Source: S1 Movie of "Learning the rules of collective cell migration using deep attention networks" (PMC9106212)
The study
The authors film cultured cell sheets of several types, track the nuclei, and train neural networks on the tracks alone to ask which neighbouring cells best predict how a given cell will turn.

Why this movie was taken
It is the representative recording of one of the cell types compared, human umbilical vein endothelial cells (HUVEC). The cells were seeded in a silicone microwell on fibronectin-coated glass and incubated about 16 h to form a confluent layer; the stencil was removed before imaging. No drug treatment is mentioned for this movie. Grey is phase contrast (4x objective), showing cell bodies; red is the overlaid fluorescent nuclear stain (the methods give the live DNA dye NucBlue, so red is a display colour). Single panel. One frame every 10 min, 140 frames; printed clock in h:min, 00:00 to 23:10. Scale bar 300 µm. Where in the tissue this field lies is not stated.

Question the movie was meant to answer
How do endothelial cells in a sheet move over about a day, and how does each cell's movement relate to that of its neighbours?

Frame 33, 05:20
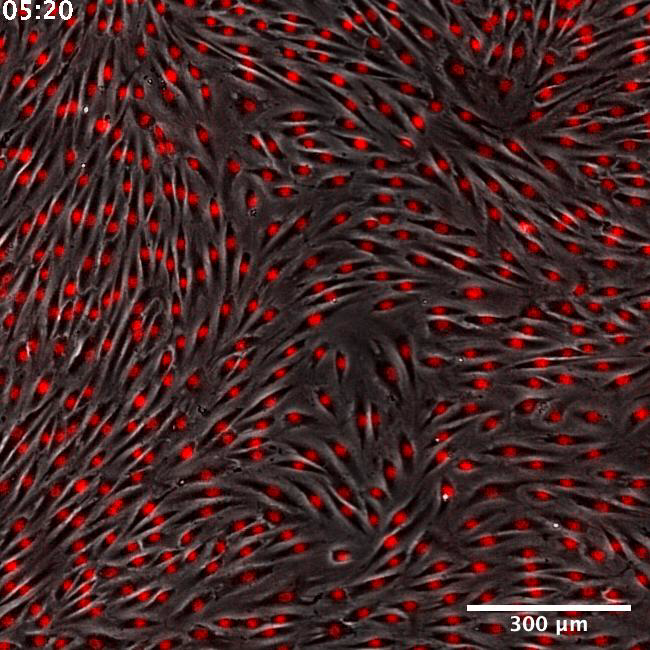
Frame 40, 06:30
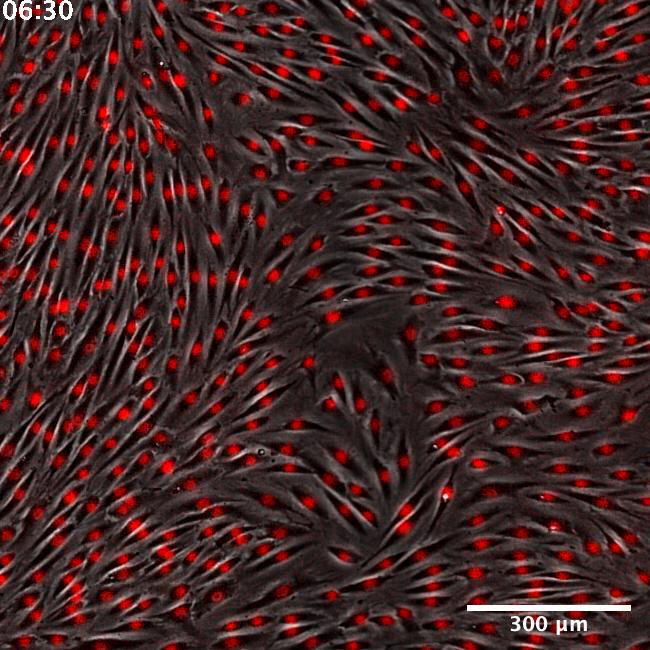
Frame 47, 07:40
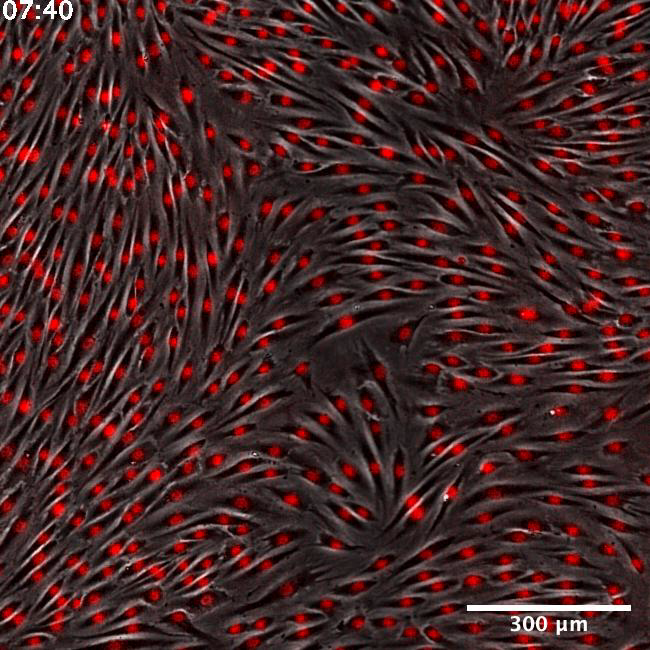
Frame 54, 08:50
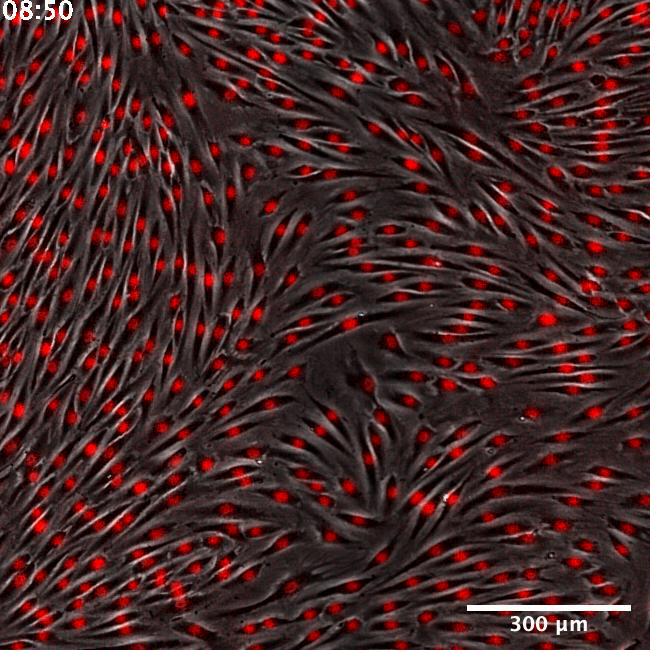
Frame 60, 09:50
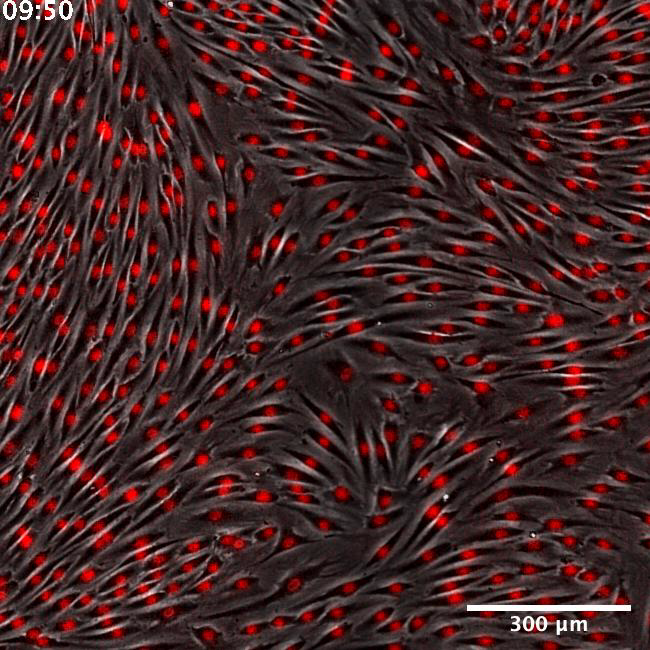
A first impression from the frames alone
Nucleus-poor, spread regions sit at or beside the focus of both fans, where crowding would be expected. Frames: flat, dark regions with few and often dim nuclei lie at the focus of the upper-right fan (about 05:10-06:30) and directly beneath the tip of the central fan (about 09:50-11:00). Established knowledge: in neural progenitor cultures, cells accumulate at comet-like defects and are depleted from trefoil-like ones. Inference: endothelial cells may behave differently because they can spread thin, so tails pointing at one spot leave a lamella instead of a pile. Alternatively, a pre-existing spread cell may organise the fan around itself, so that the patch causes the fan.

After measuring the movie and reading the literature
Sparse patches at cell fans: real but unspecific
In one film of a blood-vessel cell sheet, the two points where fans of cells converge hold about half the usual number of nuclei for part of the time, but 11 of 12 places where cell alignment breaks down are sparse too, and one fan point later becomes crowded.

What could not be tested comes first. No second HUVEC sheet was available, no non-core points are as disordered as the cores, and which came first, broad cell or defect, is unresolved. The result concerns one field.

Endothelial cells here are long and lie in aligned domains; where domains meet, cells fan toward a point. The first reader saw nucleus-poor areas at two such points and expected crowding.

The areas are there, in 2 of 2 fans. I detected nuclei in every frame and mapped cell orientation; both fans carry a comet core. In the reader's windows density within 40 µm of the core is 0.54 and 0.56 of the frame mean, from few nuclei. Dim nuclei were not missed.

The windows are favourable. The upper-right core is mildly sparse for eight hours, then reaches 1.5-1.9 near the image edge; the central core ends at 1.32. Over whole tracks only 1 of 3 main comets is low against random placement, and it is the cap, not either fan the reader named.

Nor does the deficit belong to comets. Eleven of 12 defect sites lie below non-core points, 5 of 6 comets and 6 of 6 trefoils, with no difference between kinds. Flat cells give weak texture and might attract false cores, so I repeated the map from the long axes of nuclei: 10 of 12 comet and 13 of 14 trefoil tracks are low. At wider smoothing comets are lower than trefoils, which speaks for the reader, but four of the six tracks are the cap. The upper-right comet was not recovered as a lasting track in that map. Density also falls with order away from cores. The simplest account is that cells are sparse where alignment fails.

On order of events, 2 of 3 broad cells were already broad in frame 1, one beneath the central tip and one in the cap; the upper-right cell grew with its fan. Outflow of nuclei from the cores is not distinguishable from zero for two comets and marginal for the third, so no mechanism is shown. Cores drift tailward, but the central one vanishes beside a trefoil, and annihilation may explain that.

The paper does not report it in the text searched or the figures opened. Glioma cultures already show lower density at both defect kinds, while mesothelium gathers cells at comets. What is left as new is the cell type, in one field.

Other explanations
(1) Comet cores specifically lose endothelial cells (reader's first idea), about 13%. FOR: 2 of 2 fans low in the chosen windows; head-tail step in 1 of 2; comets 0.50 against trefoils 0.70 at 28 px. AGAINST: trefoils equally low in the texture field; upper-right core later 1.5-1.9. Outflow from the core, per 1 h block: upper right 3.2±1.6 µm/h (8 of 13 blocks positive), central 0.9±1.8 (8 of 14), cap 5.1±3.7 (6 of 10): not shown for central or cap, marginal for upper right.
(2) A spread cell organises the fan (reader's second idea), about 12%. FOR: 2 of 3 broad cells present in frame 1. AGAINST: 1 of 3 grew with its fan; the central comet is itself present in frame 1, so order is unresolved; its core moves about 18 µm/h tailward and leaves the patch.
(3) Wake of a moving comet, about 10%. FOR: 3 of 3 main cores drift tailward, 14.5, 18.4, 4.8 µm/h. AGAINST: an earlier piece of the central track (7) moved 19 µm headward and track 23 moved 23 µm headward; the central comet ends with a nearby trefoil at frames 78-79, so annihilation can explain its run; the lower patch was thinning before the core left.
(4) Chance or eye selection with no real deficit, about 5%: small counts, two hand-picked fans, one field.

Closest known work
Nearest, PMC12247727 (opened): glioma cells in 2D culture, density lower at -1/2 (11%) and at +1/2 (7%). Same sign at both kinds as here; different cell type.
PMC12518141 (opened by passages): endothelial layers under shear, ±1/2 defects mapped, layer treated as extensile from defect motion; no density at cores in the passages read. The tailward drift here would differ but is 3 comets and confounded with annihilation.
PMC8337086 (opened): mesothelium, inward flow and more cells at +1/2, fewer at -1/2; trefoils agree, comets do not.
PMC10019763 (opened): contractile myoblasts, comets move tail-first, cells accumulate at the head of stationary ones.
PMC10372565 (opened): fibroblasts dense at +1, sparse at -1; says gathering at positive defects is common but not universal. Cites Kawaguchi 2017 on neural progenitors (not opened).
PMC13469578 (opened): model of holes triggered by defects in epithelia.
Left as new: only the cell type, unsheared HUVEC, in one field.

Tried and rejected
Comet-specific depletion: not supported, trefoils 6 of 6 low, 13 of 14 tracks with nuclear axes. Reversal of the usual sign at both defect kinds: rejected, trefoils are low as elsewhere. Depletion by outflow: not shown for central or cap, marginal for upper right. Missed dim nuclei: excluded. Voids against cores: the four largest gaps per frame lie within 60 µm of a comet in 12% and a trefoil in 11% of cases, against 3% for random points, so nearer than chance to both, yet most gaps are near neither. Contractile comet motion: confounded with annihilation. Scale-bar corner defects excluded.

